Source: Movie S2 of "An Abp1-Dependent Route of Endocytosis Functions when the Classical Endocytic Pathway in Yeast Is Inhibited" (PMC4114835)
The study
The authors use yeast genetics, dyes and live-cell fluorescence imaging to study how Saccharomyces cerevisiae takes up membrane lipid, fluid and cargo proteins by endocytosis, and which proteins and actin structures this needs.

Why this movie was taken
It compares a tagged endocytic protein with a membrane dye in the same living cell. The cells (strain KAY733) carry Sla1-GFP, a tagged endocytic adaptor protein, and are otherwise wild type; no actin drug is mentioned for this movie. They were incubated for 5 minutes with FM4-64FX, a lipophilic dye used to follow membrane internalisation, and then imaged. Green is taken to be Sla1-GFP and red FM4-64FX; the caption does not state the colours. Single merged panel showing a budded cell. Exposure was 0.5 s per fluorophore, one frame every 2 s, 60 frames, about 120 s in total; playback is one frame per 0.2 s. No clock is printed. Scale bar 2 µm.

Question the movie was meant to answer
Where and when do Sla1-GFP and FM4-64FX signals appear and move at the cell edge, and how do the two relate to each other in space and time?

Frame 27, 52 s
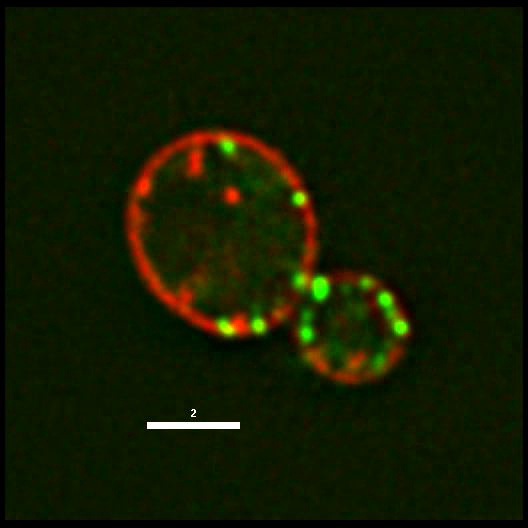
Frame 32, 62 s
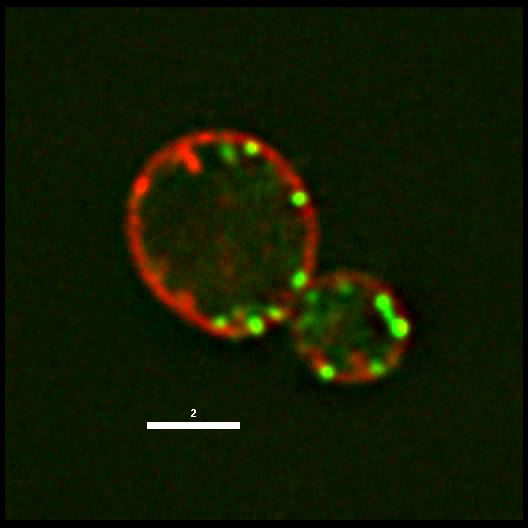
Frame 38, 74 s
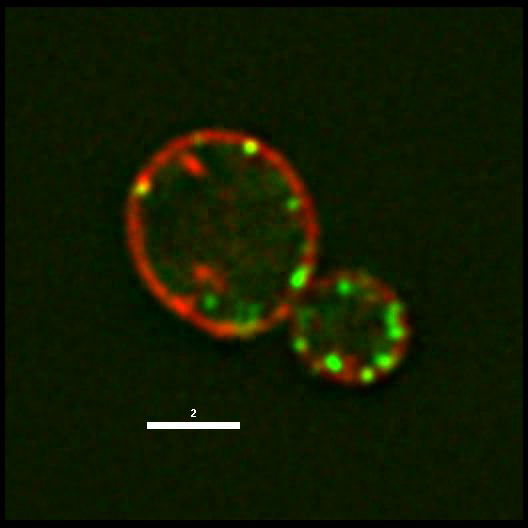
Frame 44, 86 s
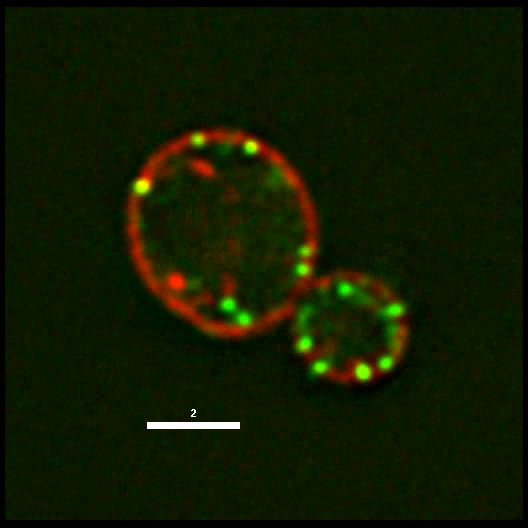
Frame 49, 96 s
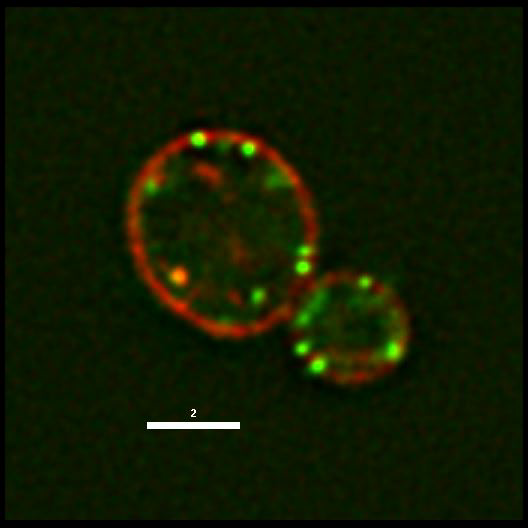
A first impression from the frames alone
A dye-rich spot in the flat plasma membrane precedes the Sla1 coat by about 20 s and fades with it. Seen: a compact FM4-64FX focus sits within the membrane outline from about 52 to 70 s without strong Sla1. Sla1 then builds at the same point from about 72 s, holds to about 90 s, moves inward and is faint by 96 s, when the dye focus is no longer obvious. This is the best candidate here for a full dye-first, coat-second, joint-departure sequence. Known: early coat proteins arrive before Sla1, and Sla1 usually marks a flat site before bending. Inference: local membrane excess, a small fold or a dye-favouring lipid patch may form first and attract or help nucleate the coat, so dye enrichment could mark the early phase before Sla1. It could also be a chance neighbour or a fold seen end-on.

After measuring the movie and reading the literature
Dye spot appears before coat protein at one site
At one place on one yeast cell's edge, a bright spot of membrane dye appeared about 12 s before the coat protein Sla1 was detectable and 22 s before it was bright, and both then moved inward; the paper's own Figure 1B plots this event, and no other measured coat site or dye spot in the mother cell repeated the sequence.

What cannot be settled comes first. There is one cell, one focal plane and no organelle marker, and the only other movie has no dye. The cause of the dye spot is therefore untested.

When a yeast cell takes in membrane, the adaptor Sla1 gathers at a spot on the edge, waits, then moves inward and disperses. The first reader saw one site where the membrane dye FM4-64FX was concentrated about 20 s before Sla1. That is correct for this site. Dye relative to neighbouring membrane was 1.21 +/- 0.11 beforehand, jumped to 1.67 in one 2 s step at 52 s, and stayed at 1.6-1.95 until 92 s. Sla1 was detectable at 64 s and half-maximal at 74 s. Both then moved inward and left the membrane line within 2-4 s of each other, although their centres were up to about 200 nm apart at the end. It is not leakage from green: other bright Sla1 patches carry little extra dye (1.08 against 1.68).

The proposed meaning does not hold as a rule. Only 1 of 8 Sla1 events on the mother cortex away from the neck had a strong dye focus beforehand (1 of 6 with a full earlier record). The median was 1.11 against 1.09 at random membrane, p = 0.35. In the other direction, 1 of 9 dye foci was followed by Sla1. Eight events cannot exclude a rare class. Chance is a fair rival: rotating the Sla1 starts around the cell gives a match 12.5% of the time, and the case was picked after looking.

The onset adds a weak clue. The dye spot did not grow in place; it appeared at full strength, about 75 nm inside the membrane line, and settled onto the line within two frames. Transients that large fill 1.1% of cortex positions. Inference: a ready-made dye-filled membrane, such as an endosome or vesicle, or a fold shifting into focus, came to rest there.

The source paper already displays this event. Figure 1B, 80 s column, points at this spot, and its kymograph shows red first, green second and a shared inward end. The text uses it only as an example of co-localisation and, in the passages searched, never comments on order. The nearest other papers opened concern lipids and early adaptors in site initiation (PMC11451990) and endosomes moving on actin cables (PMC4775215); neither showed a dye focus before Sla1 in what was read. What remains new is small: the lag, the inner-side arrival and the counts. Two-colour z-stacks with an endosome or secretory marker would settle it.

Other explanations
1. Dye-rich patch or fold that recruits the coat (first reader), about 12%. For: order and inward departure at this site. Against: median dye before Sla1 1.11 over 8 events versus 1.09 at random membrane, p = 0.35; only 1 of 9 dye foci was followed by Sla1. This meets the reader's refutation criterion for a general rule, though 8 events give little power to exclude a minority class.
2. Early endocytic stage (Ede1/Syp1) before Sla1, about 10%. For: early proteins precede Sla1 (established knowledge). Against: no reason for a 1.7-fold dye excess and the other 7 events lack it (0.96-1.29; the 1.29 one lies beside the dye stalk).
3. Chance neighbour (unrelated fold), about 25%. For: rigid rotation of Sla1 starts gives a match 12.5% of the time, and the case was chosen after looking; dye and green centroids are offset by up to 200 nm late on. Against: both go inward within 2-4 s. Stable eisosomes are a poor fit to a 42 s focus (abstracts of PMC3285718 and PMC3322162).
4. Bleed-through, bleaching or display artefact, about 3%. Against: red comes first; other bright green patches show no comparable red.

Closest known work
PMC4114835 (source, opened): nearest; the same event is plotted in Fig 1B. What is left as new is only the measured lag, the inner-side arrival over two frames, and the counts (1 of 8, 1 of 9).
PMC11451990 (opened, passages): anionic phospholipids and cargo with Yap1801/2 and Syp1 promote Ede1-centred initiation. Same: lipid may favour initiation. Differs: mother versus daughter comparison; no FM dye focus at single sites in the passages read.
PMC4775215 (opened, passages): vesicles and endosomes move along actin cables (early endosomes 125+/-119 nm/s). Same: mobile labelled bodies in yeast. Differs: no endosome resting at the membrane before Sla1 in the passages read.
PMC3322162 (opened; only abstract and introduction returned): endocytic sites avoid cortical ER and eisosomes. Differs: no dye precursor in what was read.
PMC3285718 (abstract only, not opened): stable eisosome furrows.
PMC13200705 (abstract opening only, not opened): phospholipids and exocytosis implicated in AP180 recruitment.

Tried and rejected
Bleed-through (red 1.08 at other bright Sla1 patches). Bleaching (within-frame ratio). A general dye-before-Sla1 rule (8 events, p = 0.35; the visible case scores 1.81 and only 2% of random controls exceed 1.5). The converse, dye focus then Sla1 (1 of 9). One further event, at 76 deg, had raised dye during Sla1 (1.36) but not before it (1.14), so it is not a second example. First centroid script failed and was rerun; first peak table used the wrong centre angle, 152, with a wide window. Movie S1 has no dye. Ten searches found no paper with an FM dye focus preceding Sla1; only openly licensed papers are indexed, and Huckaba 2004 and Toshima 2006 were not retrieved.

